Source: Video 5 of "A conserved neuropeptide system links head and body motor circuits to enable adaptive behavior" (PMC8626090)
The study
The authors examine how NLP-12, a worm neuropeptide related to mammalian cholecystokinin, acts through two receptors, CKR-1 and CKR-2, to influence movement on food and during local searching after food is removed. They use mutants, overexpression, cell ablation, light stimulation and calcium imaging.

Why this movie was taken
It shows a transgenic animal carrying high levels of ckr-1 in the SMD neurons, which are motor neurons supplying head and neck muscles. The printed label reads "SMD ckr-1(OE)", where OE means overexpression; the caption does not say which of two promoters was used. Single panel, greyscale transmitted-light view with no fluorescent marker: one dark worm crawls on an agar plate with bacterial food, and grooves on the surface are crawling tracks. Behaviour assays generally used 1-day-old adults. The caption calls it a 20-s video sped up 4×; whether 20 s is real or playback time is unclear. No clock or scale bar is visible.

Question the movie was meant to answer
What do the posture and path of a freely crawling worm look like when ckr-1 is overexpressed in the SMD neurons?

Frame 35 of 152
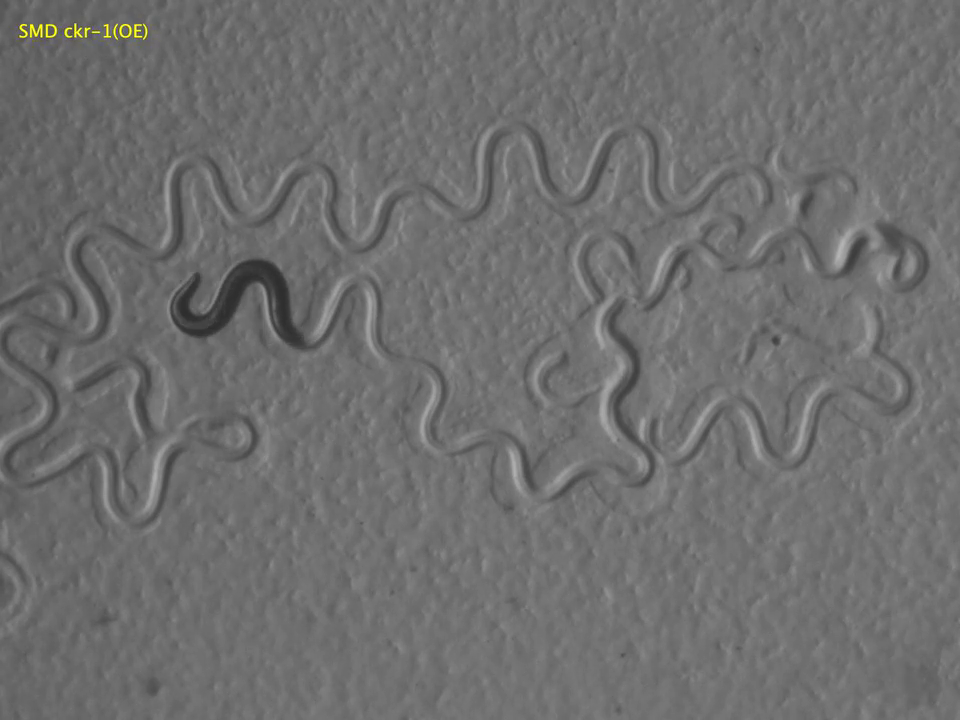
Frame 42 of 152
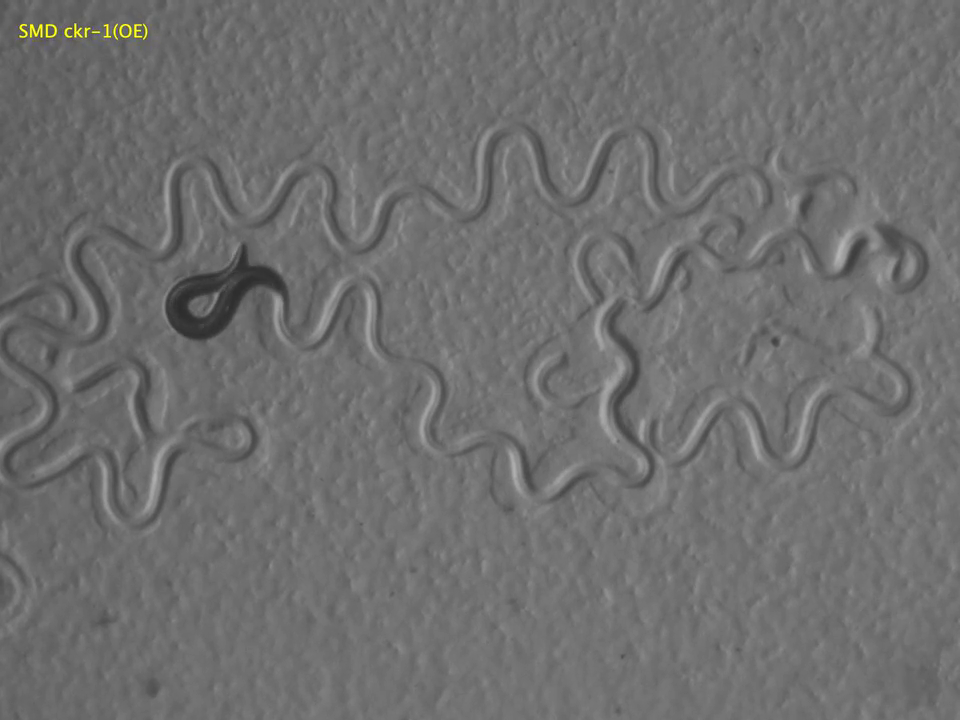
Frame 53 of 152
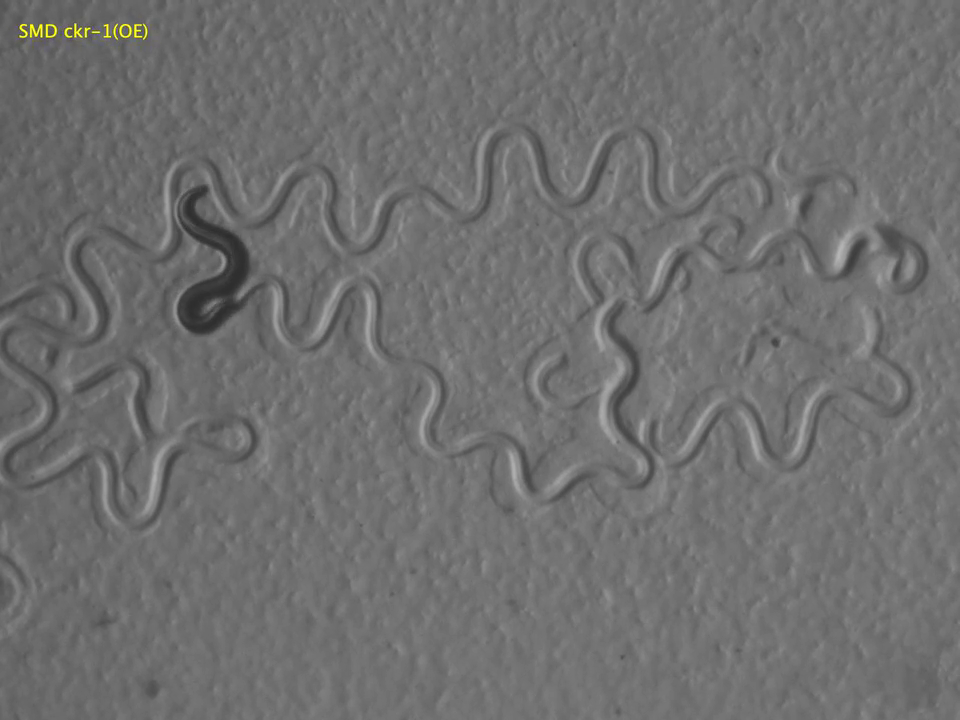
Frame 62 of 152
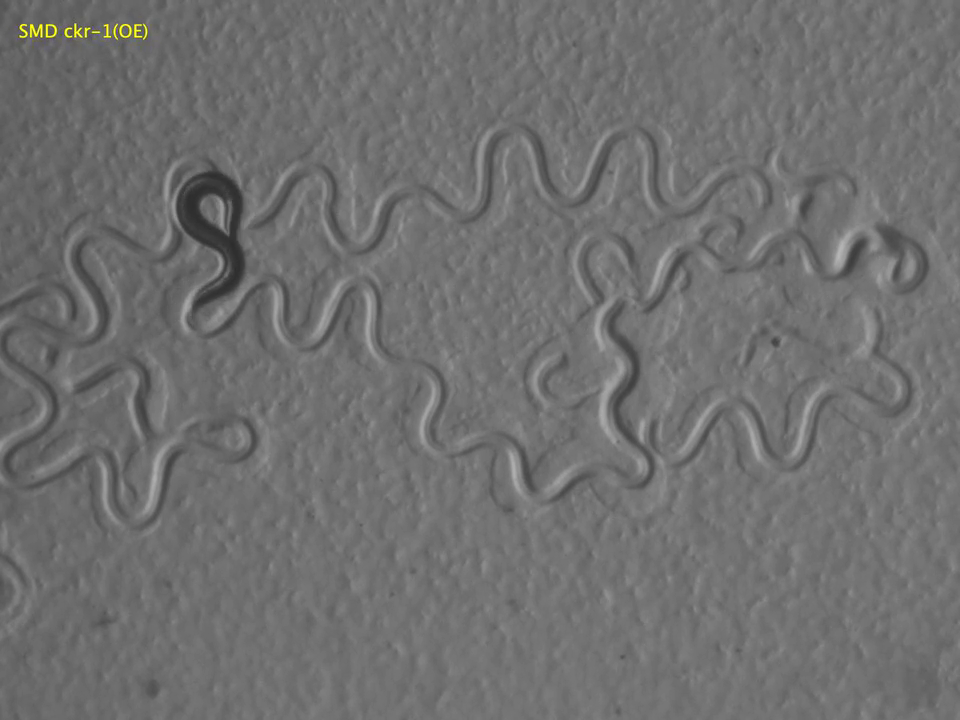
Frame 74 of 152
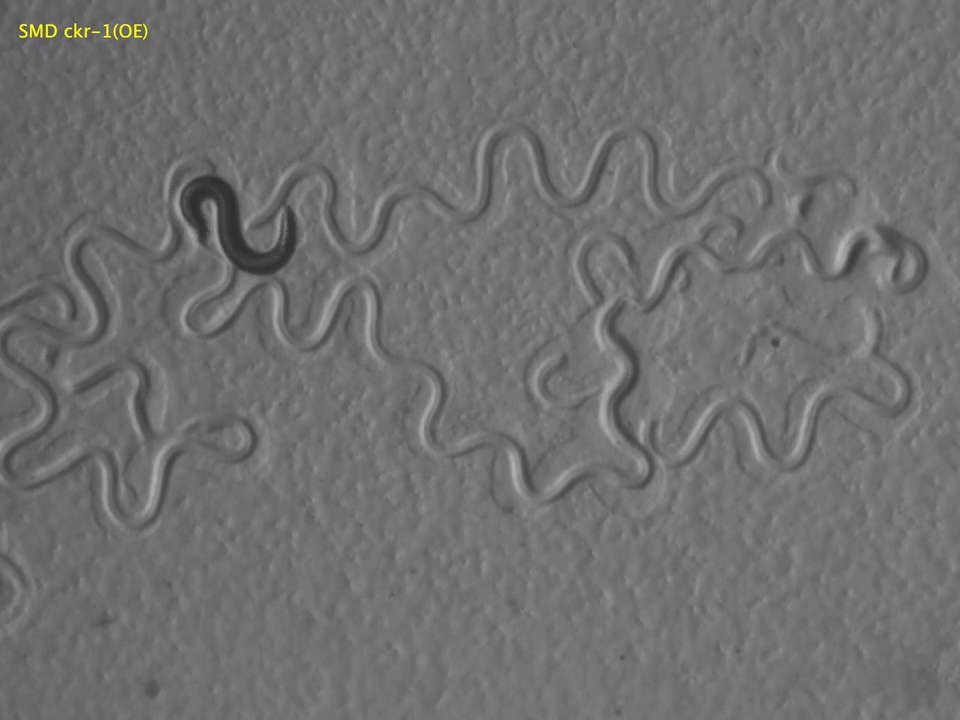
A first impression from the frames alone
Extreme bends all fall on one side, although both sides alternate. Seen: the three closed loops (about frames 39-44, 62-65, 87-91), the open hairpin (108-113) and the near-loop (130-139) are all on the same side and turn the animal in the same rotational sense, while the bends between them stay open. Extra CKR-1 in SMD might be expected to deepen dorsal and ventral bends equally. Established knowledge: deep worm turns are usually ventral. Inference: the receptor may amplify a built-in dorsoventral asymmetry (SMDV versus SMDD, RIV, or unequal transgene expression), or this animal may simply be in a one-sided turning bout. Ventral cannot be identified here.

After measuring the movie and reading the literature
One worm's closed loops all turn one way
In one clip of one worm with extra CCK-type receptor in its head-turning neurons, three of three closed loops turn clockwise although the worm bends to both sides; whether this is a brief turning bout or a lasting bias was not tested.

What cannot be decided comes first. This is one animal in one clip, ventral was not identified, and no second movie of the genotype exists, so neither the cause nor the repeatability of the pattern was tested.

What is seen is clear. SMD motor neurons bend the head to both sides, and this worm alternates strictly: seven counter-clockwise and six clockwise bends. Closed loops occur in three of six clockwise bends and none of seven counter-clockwise bends. Traced midlines give 208-246 degrees for the three loops, 171-193 for the hairpin and 200 for the near-loop; most counter-clockwise bends turn 124-178 degrees. 

One measurement limits the claim. The broad counter-clockwise bend at frame 74 reaches 219 degrees near the head before relaxing to 157, more than the hairpin or near-loop. The side difference is therefore in loop closure, not in every angle. Five of five deep bends on one side has a chance of 1/16 without bias, and successive bends are not independent.

The timing favours, but does not show, a temporary turning bias. The first three bends are near equal (about 160, 155-192, 159 degrees) and the looping starts near frame 31. However, only three bends precede it, the clockwise one was already somewhat deeper when formed, and the bias does not end within view. I put a bout at about 50%.

The sister movies do not repeat it. The nlp-12 overexpressor closes about four loops on each side, so one-sidedness is not obligatory when this peptide pathway is raised. The native ckr-1 overexpressor leaves lobes on both sides of its grooves, by eye. Neither is SMD-specific.

The link to the usual ventral bias remains a guess: straightening the body revealed no vulva. Uneven transgene expression also remains possible, because both high-level SMD strains carry extrachromosomal arrays.

The paper plots signed bending angles for SMD overexpressors (Fig 6B, Fig 6 supplement 1B-C). The averages are roughly two-sided, which speaks against a strong bias shared by all animals if signs were aligned to the ventral side; the passages I read do not say. 

The nearest known result is that deep coils in foraging wild type are ventrally biased (PMC5030097); loss of two TRP channels, which act in SMD, gives ventral circling (PMC6010301). What is left as new is small: one SMD ckr-1(OE) animal whose three closed loops share one handedness. Scoring loop side against the vulva in many animals would settle it.

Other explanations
1. Built-in ventral turning bias (RIV, SMDV versus SMDD) exposed by CKR-1. For: large coils in foraging wild type are ventrally biased, and SMD/RIV are implicated in amplitude and ventral bias; SMDV and SMDD activity follows opposite head bends. Against: Video 1 gives about 4 loops each side, though it is not SMD-specific. Test needed, ventral identification: attempted, no vulva found. About 22%.
2. Uneven transgene level in SMDD and SMDV. For: both high-level SMD strains use extrachromosomal arrays, ufEx1003 and ufEx1538, commonly mosaic (established knowledge). Against: a fixed imbalance might be expected before frame 31, but only three bends are available. Test needed, reporter per cell: impossible here. About 16%.
3. Chance, or the environment such as old grooves. For: N = 5 non-independent bends, 1/16. Groove following not measured. About 12%.
4. Image artefact: none found.

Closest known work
Nearest: PMC5030097 (opened in passages): spontaneous omega and delta coils in foraging wild type are ventrally biased. Same: deep coils favour one side. Differs: wild type foraging, side identified, no CKR-1. Left as new: only that one SMD ckr-1(OE) animal closed three loops with one handedness while bends alternated.
PMC6010301 (opened in passages): trp-1 trp-2 mutants circle ventrally; flp-22p-delta4 is the SMD promoter used there too. Same: unilateral turning linked to SMD. Differs: loss of function, continuous circling, side identified.
PMC8626090 (source, opened): deeper bends with SMD ckr-1(OE), no sidedness in passages read.
PMC4148232 and PMC4880447 (abstract openings only): nlp-12 in local search; undulation and turning as separable modes.

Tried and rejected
Automatic skeleton tips for head/tail tracking: unreliable where the worm overlaps itself or grooves, replaced by hand-traced midlines. Straightening and averaging to find the vulva: no landmark, and traces were imperfect. Reading loop direction from old grooves or Fig 6A: rejected, travel direction not marked. Scoring loop side in Videos 4 and 6: coiling/reversal, and too dim and small. Three related searches, by title and abstract only, showed no report of the same pattern; this is weak evidence of absence. Claim dropped: that every extreme angle is on one side (bend G refutes it).

